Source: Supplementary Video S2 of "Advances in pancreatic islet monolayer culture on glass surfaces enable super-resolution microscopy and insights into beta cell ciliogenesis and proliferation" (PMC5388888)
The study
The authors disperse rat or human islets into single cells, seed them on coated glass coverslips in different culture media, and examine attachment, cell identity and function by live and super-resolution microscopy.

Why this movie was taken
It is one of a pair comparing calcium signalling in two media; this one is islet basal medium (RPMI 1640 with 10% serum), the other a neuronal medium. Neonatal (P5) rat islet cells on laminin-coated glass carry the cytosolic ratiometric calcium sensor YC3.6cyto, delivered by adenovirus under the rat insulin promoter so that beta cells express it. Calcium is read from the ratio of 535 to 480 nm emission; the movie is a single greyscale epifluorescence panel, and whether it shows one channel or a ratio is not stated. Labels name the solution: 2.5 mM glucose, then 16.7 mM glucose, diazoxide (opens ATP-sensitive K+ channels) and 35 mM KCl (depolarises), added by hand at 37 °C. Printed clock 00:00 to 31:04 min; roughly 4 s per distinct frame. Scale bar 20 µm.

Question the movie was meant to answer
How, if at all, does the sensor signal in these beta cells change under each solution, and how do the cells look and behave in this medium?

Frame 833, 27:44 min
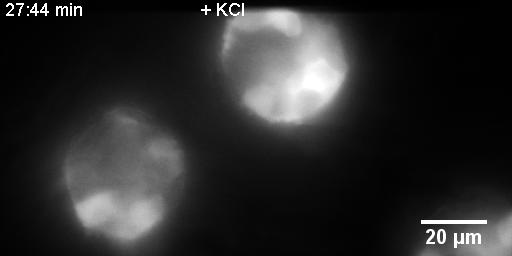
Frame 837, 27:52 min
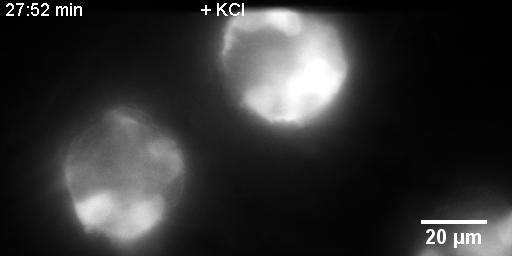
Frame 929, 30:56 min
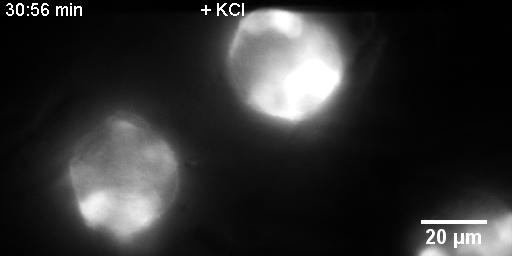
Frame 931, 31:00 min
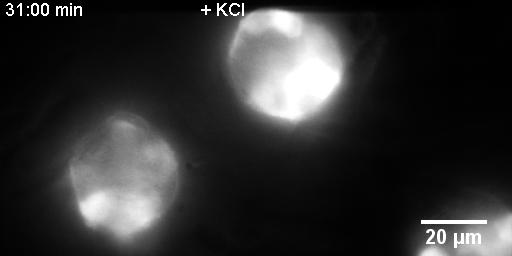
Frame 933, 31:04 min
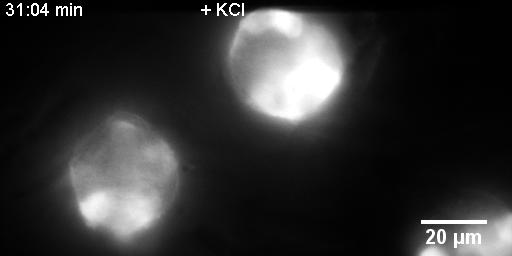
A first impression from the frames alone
Contraction alone could account for much of the lasting KCl brightening. Seen (note 18): the rise reaches 15 to 18% by 27:52, before clear narrowing. Clusters then narrow by about 3 µm, mostly by 28:24, and the plateau keeps about two thirds or more of a 25 to 40% rise. Inference by geometry: widefield signal per area scales with sensor amount over projected area. A cluster shrinking from about 40 to 37 µm packs the same sensor into about 17% more signal per area, similar in size to much of the plateau. The early rise is therefore good evidence for calcium, but the sustained plateau is much weaker evidence than it looks. The narrowing at 19:36 would inflate that spike too, but less.

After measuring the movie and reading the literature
Shrinking clusters inflate the lasting KCl brightening
After KCl, both measurable beta-cell clusters brighten before they shrink, as a calcium rise would do; they then lose 15-20% of their projected area, which is enough to account for about two thirds of the brightness that lasts, while the paper's calcium ratio falls most of the way back within about a minute.

First, the limits. The decisive test, the calcium ratio of these cells, cannot be computed from this single-channel movie; only the printed trace exists. The whole-cluster sum, the reader's own refutation test, came out partly against: it keeps +24%, 76% of its peak excess, which alone would give compaction only 37% of the plateau. What makes the clusters shrink is untested.

What is seen, in 2 of 2 measurable clusters, is a two-step brightening. By 27:52 the left cluster is 23-25% and the right 20% brighter, with fitted areas of 0.97 and 0.995. This comes before shrinkage, as a calcium rise should. Both then lose area, to 0.80 and 0.85, and core brightness climbs again, to 1.43 and 1.33. Correcting for area leaves about 1.13 and 1.08-1.11 on the plateau. In log units the area loss is about 65% of the plateau in each cluster. The right cluster was measured on never-saturated pixels.

The control behaves: at 7 of 7 glucose spikes core, sum and halo rise almost together, with little area change. At the 19:36 spike the left cluster shrinks to 0.855 and recovers by 20:24, so shape inflates that spike too, as the reader said.

The sum is not a clean arbiter. It keeps falling as the region grows and the frame cuts the halo, and sharpness rises 16-19%, so focus probably contributes. The distant halo returns near baseline, but it under-reads whenever the cluster shrinks, so I do not lean on it.

The source figure decides the direction. Fig. S3a is this field transposed, and S3b shares its spike times. Its KCl ratio peaks near 1.8 and drops in about a minute to roughly 0.95-1.32. The ratio does not keep its plateau, so the reader's inference is supported.

It recurs in 1 of 2 other movies: S3 loses 8-11% of area and its sum keeps 33% of the peak rise against 58% for the mean. S1 hardly shrinks (0.98), yet its mean still keeps 83%, which compaction does not explain.

'Contraction' remains an inference. Concentrated KCl was added by hand, and osmotic shrinkage would look the same.

The paper plots the ratio, so its conclusions stand; I found no mention of shrinkage. That single-channel brightness misleads when cells change shape is known; the nearest paper opened is PMC8901740. What is left is the size of the effect here: a useful warning about reading this video, of modest interest.

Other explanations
1. Plateau mainly sustained calcium: about 0.15. For: the integrated signal keeps 76% of its peak excess. Against: the source ratio loses most of its rise.
2. Focus shift or redistribution of light from halo to cluster: likely a contributor, about 0.6. Normalised sharpness rises 16-19%. It does not replace the area change.
3. The distant halo as an independent calcium read-out: it returns to 0.97-1.06, which looks like strong support, but it is biased low by shrinkage. At the 19:36 spike it read only 1.05 when the sum read 1.255, then undershot to 0.88. It is a lower bound, not proof.
4. Lamp or display step: about 0.05. Steps of a few per cent occur near 3:52 and 5:44 (trace). The cropped corner cluster rises to 1.35 and is unexplained; it may have moved in.
5. Saturation or gamma: unlikely. The left cluster showed no saturated pixels and the right result holds on never-saturated pixels; the core/sum gap survives gamma 0.8-2.2.
6. Cause of shrinkage, contractile or osmotic: untested. Concentrated KCl was added by hand, so about 70 mOsm extra is plausible (inference). The reversible shrinkage at 19:36 coincides with a calcium spike, but also with a hand addition of diazoxide.

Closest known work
Nearest, opened: PMC8901740. In contracting cardiomyocytes a single channel is distorted by movement and shape change and the ratio corrects it; same logic, but a voltage sensor with a reference fluorophore.
PMC10880540 (opened): single-wavelength intensity depends on indicator concentration and path length, unlike ratiometric signals; Fluo4 in neurons.
PMC13370694 (opened): emission ratiometry plus motion tracking in contracting hearts.
PMC5388888 (source, opened): same cells, plots the ratio.
PMC5038697 (search abstract only): non-ratiometric probes affected by focal shifts and sample movement.
Four searches on beta-cell or islet contraction, shrinkage or rounding gave no matching paper among the results.
Left as new: only the size of the effect in these KCl-treated beta-cell clusters, 15-20% area loss.

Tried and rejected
A radial outline snapped to inner cells; replaced by row-band edges and a similarity fit. Two left row bands jump before 21 min and are used only for KCl. An outline scaled to 0.92 before shrinkage was meaningless. The distant halo was first treated as insensitive to shape; the 19:36 event shows it is biased low, so it was demoted. Intensity-mask areas in S1 and S3 overstated shrinkage in S1; replaced by the fit. Addition of glucose gave no comparable fitted area loss (1.02).

